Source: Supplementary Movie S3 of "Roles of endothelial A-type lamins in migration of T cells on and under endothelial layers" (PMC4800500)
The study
The authors use siRNA against LMNA to lower A-type lamins, which help set nuclear stiffness, in cultured mouse endothelial cells (bEnd.3), and test how T cells migrate on and under these cell layers.

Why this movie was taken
It shows a T cell and the nucleus of an LMNA-knockdown endothelial cell during crawling on the upper (luminal) side of the layer; a companion movie shows the control siRNA condition. The endothelial cells form a confluent layer on a grooved surface that aligns them, and are activated with TNF-α and SDF-1α. The T cells are activated mouse DO11.10 CD4+ T cells, under flow of medium (2 dyn/cm² in these assays). Single panel: greyscale is transmitted light (DIC), in which T cells on top of the layer have a dark shadow beside them; blue marks endothelial nuclei. Frames about 15 s apart, clock in mm:ss, from 00:00 to 05:15. Scale bar 10 µm.

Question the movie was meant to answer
How does a T cell crawling on the layer move in relation to the nucleus of a lamin-depleted endothelial cell?

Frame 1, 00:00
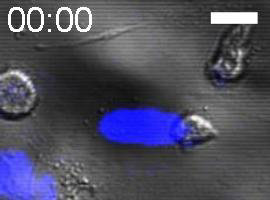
An endothelial layer activated with TNF-α and SDF-1α is holding T cells on its luminal surface against flow. TNF-α raises endothelial ICAM-1 and VCAM-1 (PMC5810271), which T-cell integrins LFA-1 and VLA-4 bind, while chemokine keeps those integrins active; a crawling T cell then pushes out an actin-rich front and pulls in its rear by myosin contraction. Beneath it, the endothelial nucleus is the bulkiest, stiffest part of a very thin cell and probably bulges into the lumen. A-type lamins contribute to that stiffness (PMC8186481), so their knockdown asks whether a softer nucleus changes how a T cell passes over or around it.

The central nucleus is intact and elongated, about 19 by 8 µm, probably aligned by the grooves. A T cell sits at one end, its rounded side overlapping the nuclear tip and its other side tapering to a point. If that point is a uropod, the cell is polarized to move onto the nucleus, but one frame cannot show direction. Its dark shadow fits a luminal position. Two other T cells differ in state: one is round and unpolarized, the other stretched out as if migrating. A neighbouring endothelial nucleus looks lobed, which lamin loss can cause, though overlapping nuclei could look similar.

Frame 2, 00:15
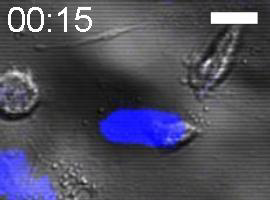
The T cell has crawled onto the end of the endothelial nucleus, advancing rounded side first, which confirms that its tapered point is the trailing rear. That rear moved about 4 µm in 15 s (roughly 16 µm/min), a brisk pace for T cells, so the nuclear tip did not visibly stall it. Actin-driven extension at the front, with integrin grip and myosin pulling in the rear, probably powers this, though flow could assist.

Its texture and shadow now lie across the nuclear end, supporting a luminal position. The far end of the nucleus has not shifted, so the cell is mounting it rather than pushing it along. The slight bulge at the covered lower edge could be local deformation or dye in the T cell itself. Small granules exposed behind the rear are probably endothelial vesicles it had covered.

The stretched T cell has narrowed and spread a thin ruffled front, probably a lamellipodium, while the round cell remains in place without a clear polarity.

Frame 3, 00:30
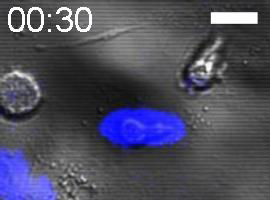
The T cell is crossing directly over the nucleus along its long axis, and the lamin-depleted nucleus has neither blocked nor diverted it. Its ring-like body now lies over the middle to far half of the nucleus, with a thin tail behind. If that tail marks the rear, the rear advanced about 7 µm in 15 s, faster than before, as expected when myosin contraction draws in a trailing uropod.

The nucleus keeps both ends in place, and the end just vacated is smoothly rounded, so the T cell is not dragging it and leaves no lasting dent at this resolution. The bulge on the lower edge has moved along with the T cell. This still fits transient deformation, but the faint nuclear-dye signal in the other T cells makes dye within this T cell at least as likely.

The stretched T cell has shortened by pulling in its rear about 4–5 µm while its front barely advanced; its side ruffle is gone and a small protrusion projects from the opposite flank, suggesting it is probing anew. The round cell remains unpolarized.

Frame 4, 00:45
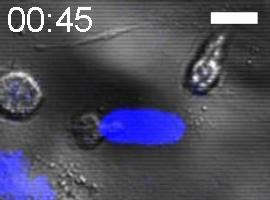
The T cell has crossed the lamin-depleted nucleus and is coming down its far end, its rounded body now on the thin part of the endothelial cell while a short tail still lies over the nuclear tip. The body moved nearly 10 µm in 15 s (about 39 µm/min), its fastest step so far, so the cell sped up while leaving the nucleus. Contraction of the elongated rear probably contributed; flow could assist or oppose, since its direction is not marked and T cells often crawl upstream on ICAM-1 (PMC6527389). The nucleus was no evident barrier.

The nucleus kept its position and overall outline, and its lower-edge bulge, under 1 µm, disappeared as the T cell left. The body now off the nucleus shows little dye signal, but that signal is faint and patchy in the other T cells too, so one frame cannot exclude dye in the T cell. Slight reversible indentation, dye overlap and an optical effect of the overlying cell all remain possible.

The stretched T cell has withdrawn its flank protrusion and front ruffles, becoming a smoother teardrop with its tail tip still anchored: a pause in probing. The round cell remains unpolarized.

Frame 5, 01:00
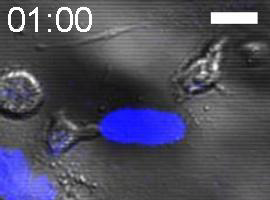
The T cell has cleared the lamin-depleted nucleus with its body and is spreading beyond it, while its rear lags as a drawn-out tail about 5 µm long reaching back to the nuclear tip. The front advanced about 5 µm in 15 s, slower than the previous step, as the rounded body became angular with a front about 9 µm wide across its path. Actin protrusion is probably broadening the front while residual integrin adhesion holds the rear until myosin pulls it free.

The nucleus stays in place, so any pull from the tail is too weak to shift it visibly. Faint nuclear dye is now evident in the T cell's body, so dye overlap could account for the earlier bulge as well as indentation could.

The neighbouring stretched T cell has resumed probing, with a thin fringe at its front and a new flank protrusion, its tail tip still nearly fixed. Behind it a blurred, out-of-focus body appears, probably an unattached cell carried past above the layer by the flow. The round cell remains unpolarized.

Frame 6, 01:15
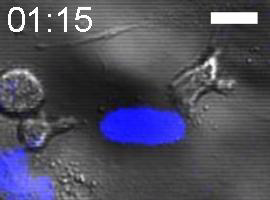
The T cell has freed its rear from the lamin-depleted nucleus. Its tail tip now lies about 4–5 µm beyond the nuclear end, having advanced about 5 µm, as much as the body and front (5–6 µm, a little over 20 µm/min). Rear and front therefore moved together and the tail kept its length of about 5 µm, as expected once myosin contraction detaches a uropod as fast as the front extends. The broad front has narrowed to a compact body now abutting the round T cell and close to the neighbouring endothelial nucleus, so contact could redirect it next.

The crossed nucleus keeps its position and elongated shape, showing no lasting displacement or visible deformation from the passage.

The other migrating T cell has flattened and spread a broad front toward the nucleus's opposite end, pulled its old tail in about 3 µm, and enlarged its flank protrusion. Its forked shape suggests competing protrusions or a second retained attachment. The round cell remains largely stationary.

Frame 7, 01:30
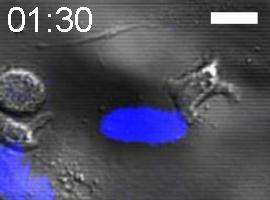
The T cell that crossed the lamin-depleted nucleus is now slipping between the round T cell and the edge of the neighbouring endothelial nucleus. Its body advanced 4–5 µm and stretched along the gap, so contact has not stopped it. Its rear was drawn in by about 5 µm, keeping pace with the body, as expected if myosin contraction keeps overcoming the uropod's adhesions.

The second migrating T cell has spread its broad front 1–2 µm further, with one corner now touching or slightly overlapping the nucleus's opposite end. Its rear followed by about 2 µm, while the flank arm lengthened and bent, possibly a second trailing attachment. The nucleus holds its position and the end facing this front keeps its outline, so first contact produced no resolvable dent.

The round cell stays unpolarized. It has crept about 2 µm toward the crossed nucleus since 00:00, mostly before the first T cell touched it, so that cell need not have pushed it.

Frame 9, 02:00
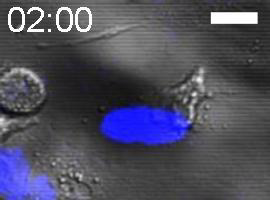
The second T cell has mounted the end of the lamin-depleted nucleus and has released its side arm. Halfway through the interval its thin front already overlay the nuclear end by about 3 µm while the arm was still fully extended; the arm then retracted about 6 µm within 15 s, leaving only a stub. Mounting therefore began before the arm let go. This abrupt loss supports a second trailing attachment, probably freed when integrin bonds gave way to myosin tension. Its main rear advanced only about 3 µm in 30 s and its upper front corner barely moved, so the cell became more compact. The tethered arm may explain this slow pace, although resistance at the nuclear edge is possible.

The T cell's texture now overlies the nuclear tip, fitting a luminal position. The nucleus holds its place; its uneven signal and slightly extended end beneath the T cell could be optical or dye overlap rather than deformation.

The first T cell has continued through the gap and is mostly out of view, its tail following by about 3 µm. The round cell remains unpolarized.

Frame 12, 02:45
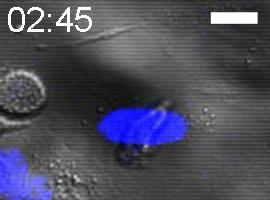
The second T cell has climbed over the lamin-depleted nucleus and is coming down its other flank. It swung from the nuclear end to a slanting path over the middle, across the short axis, unlike the first cell's lengthwise route. Its front is now about 4 µm beyond the nucleus, gained mostly in the last 15 s, while its tail still trails over the opposite edge. The rear moved about 2 µm in the first 15 s, then roughly 4 µm per step, so losing the side arm probably freed it and nuclear resistance looks less likely.

The bands of uneven nuclear signal travelled with the T cell, supporting optical overlap. The dark edge at its front fits a luminal position. The nucleus was not dragged: its slight shift is shared by neighbouring granules. Its uncovered end looks more pointed, possibly mild deformation.

The first T cell's visible tail has barely advanced, and the round cell remains unpolarized.

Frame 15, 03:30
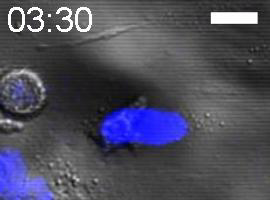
The second T cell abandoned its descent of the nucleus's flank and turned along the long axis of the lamin-depleted nucleus. Over the first 30 s the flank front withdrew about 4 µm until almost nothing showed beyond that edge, while the opposite side extended to about 5 µm past the other edge; the whole cell backed up about 2–3 µm in the first 15 s. The reversal was brief: by 03:15 a thin leading edge had already swept across the nucleus to the end the first T cell had left by, and the body has since moved about 3 µm per step toward it. At 03:30 this dark-edged front reaches 3–4 µm past that end, with a smaller spike over the flank beside it, and the opposite overhang has shrunk to a stub.

Actin assembly probably collapsed at the first front and shifted to the side facing the nuclear end, with myosin drawing in the opposite side. Flow, grooves or chemokine could bias the choice, but the movie cannot separate these. Nuclear resistance to the descent is not excluded either.

The nucleus stays in place. Its end, pointed at 02:45, is rounder again with the T cell on it, so any deformation was small and reversible. The first T cell's visible tail shortened by 1–2 µm; the round cell stays put.

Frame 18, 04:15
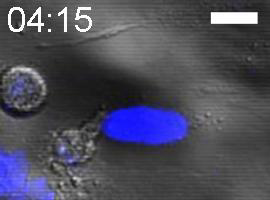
The second T cell has committed to the front that emerged by 03:30 and crawled off the lamin-depleted nucleus, leaving by the same end as the first. In the first 15 s that front advanced about 4 µm and the last flank stub was withdrawn. The body then turned obliquely toward the neighbouring nucleus and slowed to 2–3 µm per step, while a tail lagged over the nuclear tip. By 04:15 the tail, about 5 µm long, had come off the nucleus except for its tip, which still touches the nuclear edge and is probably held there by remaining adhesions. The T cell's own dye signal lies in its forward half, as expected for a nucleus ahead of a uropod.

The nucleus did not stop this cell from leaving once the new front was established. Whether the earlier reversal was a spontaneous loss of polarity or was provoked by the nuclear bulge remains open. Uncovered, the endothelial nucleus is again smooth, rounded and about 19 by 8 µm; the vacated tip looked slightly pointed until the tail left, so slight elastic deformation or optical overlap remains possible.

The first T cell's tail has left view; the round cell remains unpolarized.

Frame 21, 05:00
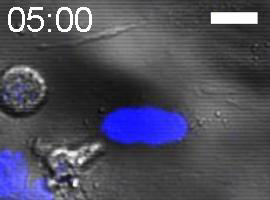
The second T cell has let go of the lamin-depleted nucleus and is now searching for a direction at the edge of the neighbouring nucleus. Until 04:45 its tail tip crept only about 3 µm along the nuclear end while its front kept advancing, so the cell stretched to about 20 µm, its front touching or slightly overlapping the neighbour's nuclear edge. Persistent rear adhesion probably caused this stretching. In the last 15 s that front pulled back 3–4 µm and a thin, dark-edged sheet spread about 5 µm toward the gap below the round T cell, leaving the cell forked. Actin assembly has probably shifted to this new site, as it did on the nucleus. The neighbouring nucleus might have redirected it, though spontaneous repolarization is equally possible.

The tail swung about 4 µm sideways in the same 15 s, so its tip probably lost its hold at the nuclear end as the cell turned, rather than staying tethered.

The crossed nucleus stays in place. Its outline now shows slight notches with no T cell on top, so small contour changes like those considered deformation earlier need not be caused by crossing. The round cell remains unpolarized.

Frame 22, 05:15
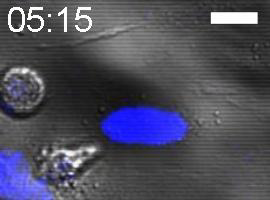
The second T cell is resolving its forked shape by filling in the space between its two arms and gathering itself into a compact wedge. The thin sheet has lost its dark leading corner, which drew back by 2–3 µm, and the older arm along the neighbouring nucleus has been pulled in, while the margin between them advanced about 2 µm as a broad, ruffled front facing that nucleus. Actin assembly has probably spread along this margin rather than stopped, but a lasting new direction is not established. The tail tip advanced only about 1 µm, so the rear may be gripping again after its swing.

The lamin-depleted nucleus stays in place, and the notches seen at 05:00 have already vanished with no T cell on top, reinforcing that such contour changes are unreliable evidence of indentation. Both T cells have crossed it on the luminal side without visibly displacing it, one directly and one after repolarizing. Whether lamin loss made this easier requires the control. The round cell remains unpolarized.

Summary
T cells crawl on activated endothelium by coupling actin protrusion at the front to integrin grip and myosin-driven rear retraction; this machinery is known from other work and is not labelled here. In this movie, two T cells crossed the same lamin-depleted nucleus in turn. The first mounted one end at 00:00–00:15, travelled along the long axis, moved its body nearly 10 µm in its fastest step to lie beyond the far end by 00:45, and freed its tail by 01:15. It then squeezed past the round T cell.

The second T cell touched the nucleus with a forked front (01:30), overlay its end by 01:45 and lost its side arm by 02:00. At 02:45 it extended over one flank, then backed up 2–3 µm, turned along the long axis and reached past the first cell's exit end by 03:15–03:30. Its body was off by 04:15, but its tail tip stayed at the nuclear edge until 04:45, stretching the cell to about 20 µm. Beside the neighbouring nucleus it forked and became compact again (05:00–05:15).

Throughout, the endothelial nucleus stayed in place and kept its elongated form of about 19 by 8 µm, while a third T cell remained round.

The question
On this lamin-depleted cell, T cells crawl directly over the nucleus rather than being forced around it. The first crossed lengthwise without stopping (00:00–00:45). The second reversed briefly and repolarized on top before leaving (02:45–04:15), so passage can be direct or hesitant. Neither visibly dragged the nucleus or left a lasting dent.

The movie answers how T cells move relative to the nucleus clearly for these two cells, but only partly as a general rule. Edge bulges under a T cell stayed within about 1 µm; they cannot be read as indentation, because T-cell dye and texture alter the nuclear signal and the outline also varies with no cell on top. In the companion control movie the marked T cell passed between two nuclei, its front only briefly overlapping one, yet an unmarked T cell crossed over another nucleus (02:45–03:15). Crossing therefore does not require lamin loss, and whether lamin loss makes it easier or more frequent needs counts over many cells.

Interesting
The second T cell changed direction while on the nucleus. The nuclear bulge, or the adhesion molecules above it, might destabilize polarity, but spontaneous turning is equally plausible; the same cell forked and turned again after leaving the nucleus, beside a neighbour. I am confident of the turn and unsure of its cause. Imaging F-actin in many cells, on and off nuclei, in control and knockdown layers would test this.

Both T cells entered near one nuclear end, left by the other and approached the same neighbouring nucleus. Flow, grooves or local adhesion cues could guide them. The direction of flow is not marked, and CD4+ T cells can crawl upstream on ICAM-1 and initially do so on activated endothelium (PMC6527389), so flow need not be pushing them. The shared route is clear, but two cells cannot establish guidance. Rotating flow relative to the grooves and mapping ICAM-1 and chemokine would separate these possibilities.

The second T cell lost its bent side arm abruptly (01:45–02:00), after its front had already begun to mount. The arm may have been an integrin tether that slowed the cell; I am moderately confident that it was attached, less so that it caused the delay. Live imaging of LFA-1 and membrane, combined with integrin blockade or partial myosin inhibition, could test this.

